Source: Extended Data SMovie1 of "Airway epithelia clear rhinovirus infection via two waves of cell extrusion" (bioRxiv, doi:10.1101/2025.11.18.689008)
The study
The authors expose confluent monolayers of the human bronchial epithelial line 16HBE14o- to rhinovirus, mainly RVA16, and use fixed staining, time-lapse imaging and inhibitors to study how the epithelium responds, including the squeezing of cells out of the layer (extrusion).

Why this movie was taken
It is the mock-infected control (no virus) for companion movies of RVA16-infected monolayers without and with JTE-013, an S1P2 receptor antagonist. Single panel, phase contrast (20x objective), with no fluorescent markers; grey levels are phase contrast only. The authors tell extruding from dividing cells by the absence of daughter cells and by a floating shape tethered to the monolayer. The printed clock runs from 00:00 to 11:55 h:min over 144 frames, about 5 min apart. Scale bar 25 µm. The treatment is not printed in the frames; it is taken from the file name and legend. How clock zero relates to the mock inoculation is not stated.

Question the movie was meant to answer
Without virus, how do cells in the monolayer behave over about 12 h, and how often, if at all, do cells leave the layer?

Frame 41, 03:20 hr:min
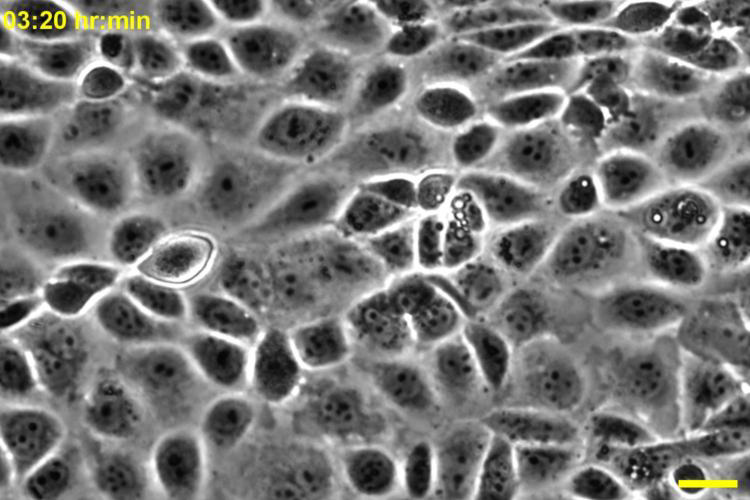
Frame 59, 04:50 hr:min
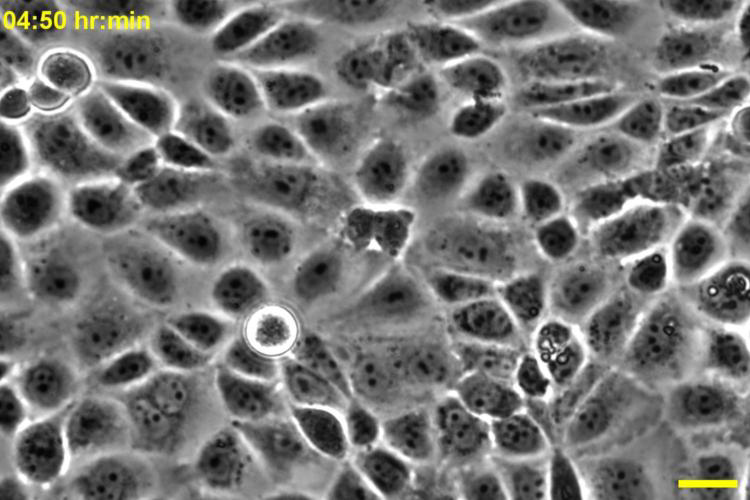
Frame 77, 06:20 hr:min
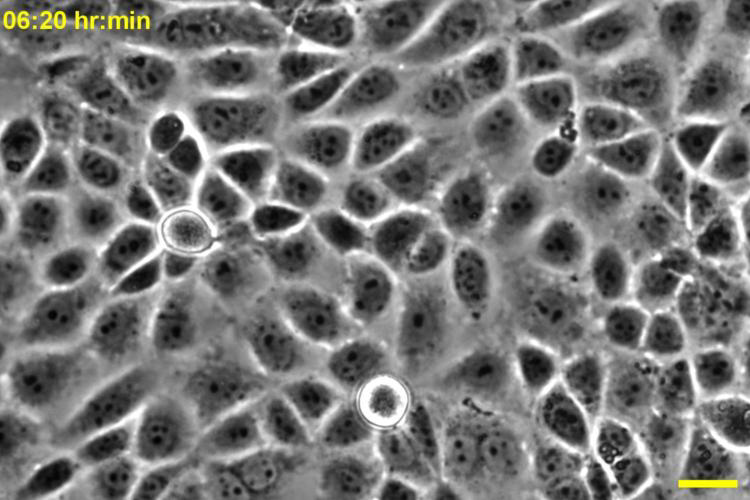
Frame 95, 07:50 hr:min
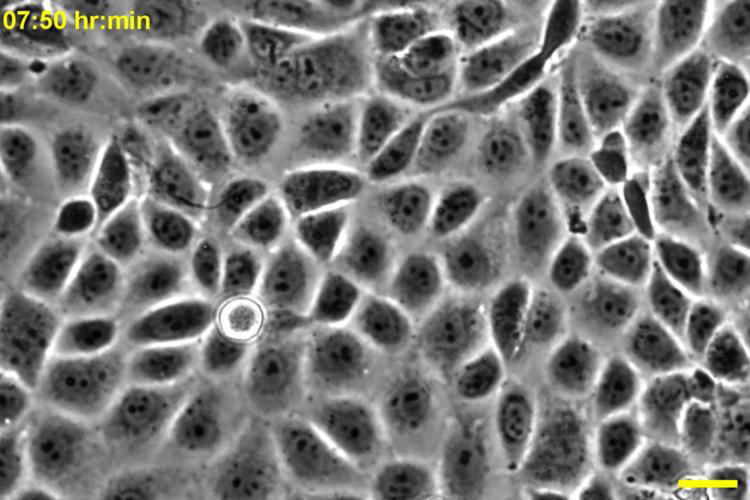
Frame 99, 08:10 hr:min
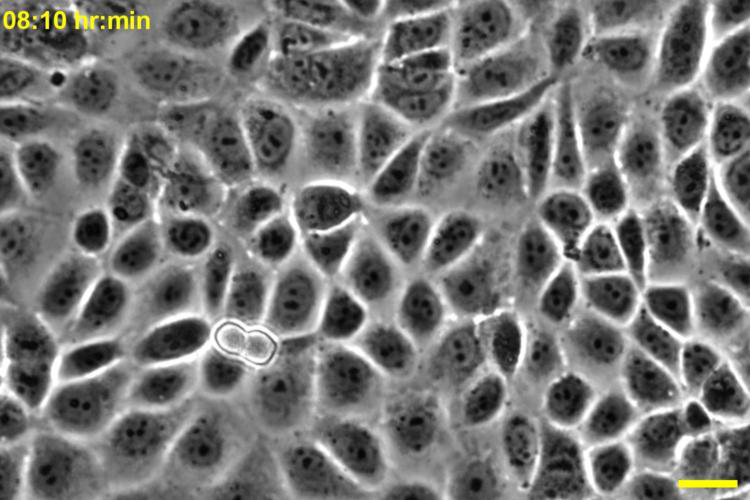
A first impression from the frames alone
One cell stays a refractile ball for about four hours without dividing or detaching. Frames: a flat spindle cell shortens to a lemon shape (03:20), becomes a sphere (about 03:45) and stays one until it leaves view, keeping pace with the cells beneath it. It outlasts both slow mitoses in the movie, and its halo is wider and brighter. Known: extruding cells can stay tethered, and interphase cells that lose adhesion can round much like mitotic cells. Inference: this is either a tethered live extrusion in the uninfected control or a prolonged mitotic arrest. The choice directly changes the background extrusion count.

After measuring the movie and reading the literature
One uninfected cell stays balled up four hours
In an uninfected layer of airway cells, one large cell rounded into a smooth ball and rode with its neighbours for about four hours without visibly dividing, dying or detaching before it left view, and the movie cannot tell whether it was stuck in division or had been squeezed out but stayed attached.

What decides this case cannot be tested here: chromosomes are unlabelled, the base of the cell is hidden under the halo, and the cell leaves the picture before its end. What follows concerns one cell in one mock movie.

The first reader saw a real event. A large flat spindle cell pulls in its ends, becomes lemon-shaped at about 03:20 and a smooth ball by 03:30-03:45. It is whole in view until about 07:15 and its rim is last seen at 07:45: 3 h 45 min for certain, about 4 h 15 min with the cut-off view. It moves with the sheet, within about 12 px over some 285 px, so it is attached. It does not bleb, whereas a dying cell in the same movie falls into vesicles within 5-10 min.

The reader's halo cue does not identify it. It is brighter than one dividing ball, but that ball brightened until it divided, and a larger, equally conspicuous ball split into about three parts.

For mitosis: the focal cell follows the shapes of dividing cells, and 3 of 3 timed smooth balls in this movie divided. Inward motion around it was strong during rounding and not measurable afterwards, although that measure includes its own tips and cannot exclude early closure beneath it. Against mitosis: the same 3 of 3 divided sooner, the slowest in about 110 min; no division was seen in twice that time; another round cell left view unresolved; and the infected movies contain at least three balls that stayed undivided for hours, two of them lumpier, one cut by the edges. I put delayed mitosis at 50% and tethered live extrusion at 42%: the reader's either/or stands undecided. The cause of any delay is untested.

The paper does not mention this cell. Its legend says 'few extrusion events', and its rule, applied at 2 h intervals, calls a floating tethered cell without daughters an extrusion. This ball could be counted under that rule, perhaps more than once; whether it was is unknown. The reader's claim that identity changes the background count is fair for a low mock rate (about 2-5 per 1000, by eye), but one ball cannot alter the infected-mock difference.

The nearest opened paper reports light-prolonged mitosis of minutes, not hours; hours-long mitosis is known under drugs; background live extrusion is known (abstracts). What remains is one censored example of a known kind, useful as a scoring caution. An H2B reporter, a z-stack or the uncropped field would decide it.

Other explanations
1. Live extruded cell still tethered, about 42%. For: refractile, overlaps its neighbours, no daughters seen, carried with the sheet, long-lived like the undivided balls of the infected movies; fits the paper's rule for extrusion. Against: no continuing inward motion after rounding (closure may have finished by then or lie hidden under the ball); the two SMovie2 balls are lumpier. Basal closure untested.
2. Interphase cell that lost adhesion but was not squeezed out, about 5%. For: smooth and attached. Against: no respreading seen; otherwise untested.
3. Dying cell, about 2%. Against: no bleb or fragmentation; a dying cell in the same movie breaks into vesicles within 5-10 min (frames 82-84).
4. Artefact (mis-tracking, debris, focus, splice), below 1%. Against: followed through individual frames from a flat cell in the sheet.

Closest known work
Nearest opened: PMC10620154 (passages): strong imaging light prolongs mitosis in human RPE1 cells, about 20 to 29 min on average. Same: live imaging can delay mitosis. Differs: fluorescence light, far smaller delay, chromosomes labelled.
PMC10257419 (opened, passages): HAP1 diploids and tetraploids took about 34 and 30 min untreated; CENP-E inhibition gave 197 min in diploids and longer arrest in tetraploids. Same: hours-long mitosis that may still end in division. Differs: drug-induced; tetraploidy alone did not delay.
PMC5355243 (opened, passages): human bronchial epithelial cells, cytokinesis failure and multipolar division with asbestos. Differs: asbestos, another line, no four-hour rounded cell in the passages read.
PMC4337653, PMC12571905, PMC7619646 (not opened; abstracts): crowded live cells are extruded and die later. Differs: abstracts do not give hours-long tethering in an unperturbed sheet.
PMC6224566 (not opened; abstract): vSrc cells extrude using cytokinetic machinery; oncogene, zebrafish.
Left as new: only one rounded cell lasting about 4 h in an unperturbed 16HBE14o- sheet, identity unknown.

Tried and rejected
Halo width and brightness as a sign of extrusion: rejected; a larger bright-haloed ball divides and a dividing ball's halo brightens until division.
Flow test for neighbours closing beneath: signal during rounding, none afterwards; it includes the cell's own tips and cannot exclude early closure.
Core area (142 to 95 um2) and texture as chromosome readouts: rejected, set by the halo.
Automatic census of balls: missed visible balls, not used as a negative, so no rate of long-lived balls is claimed.
Template positions after about frame 86 stick at the image edge and were not used.

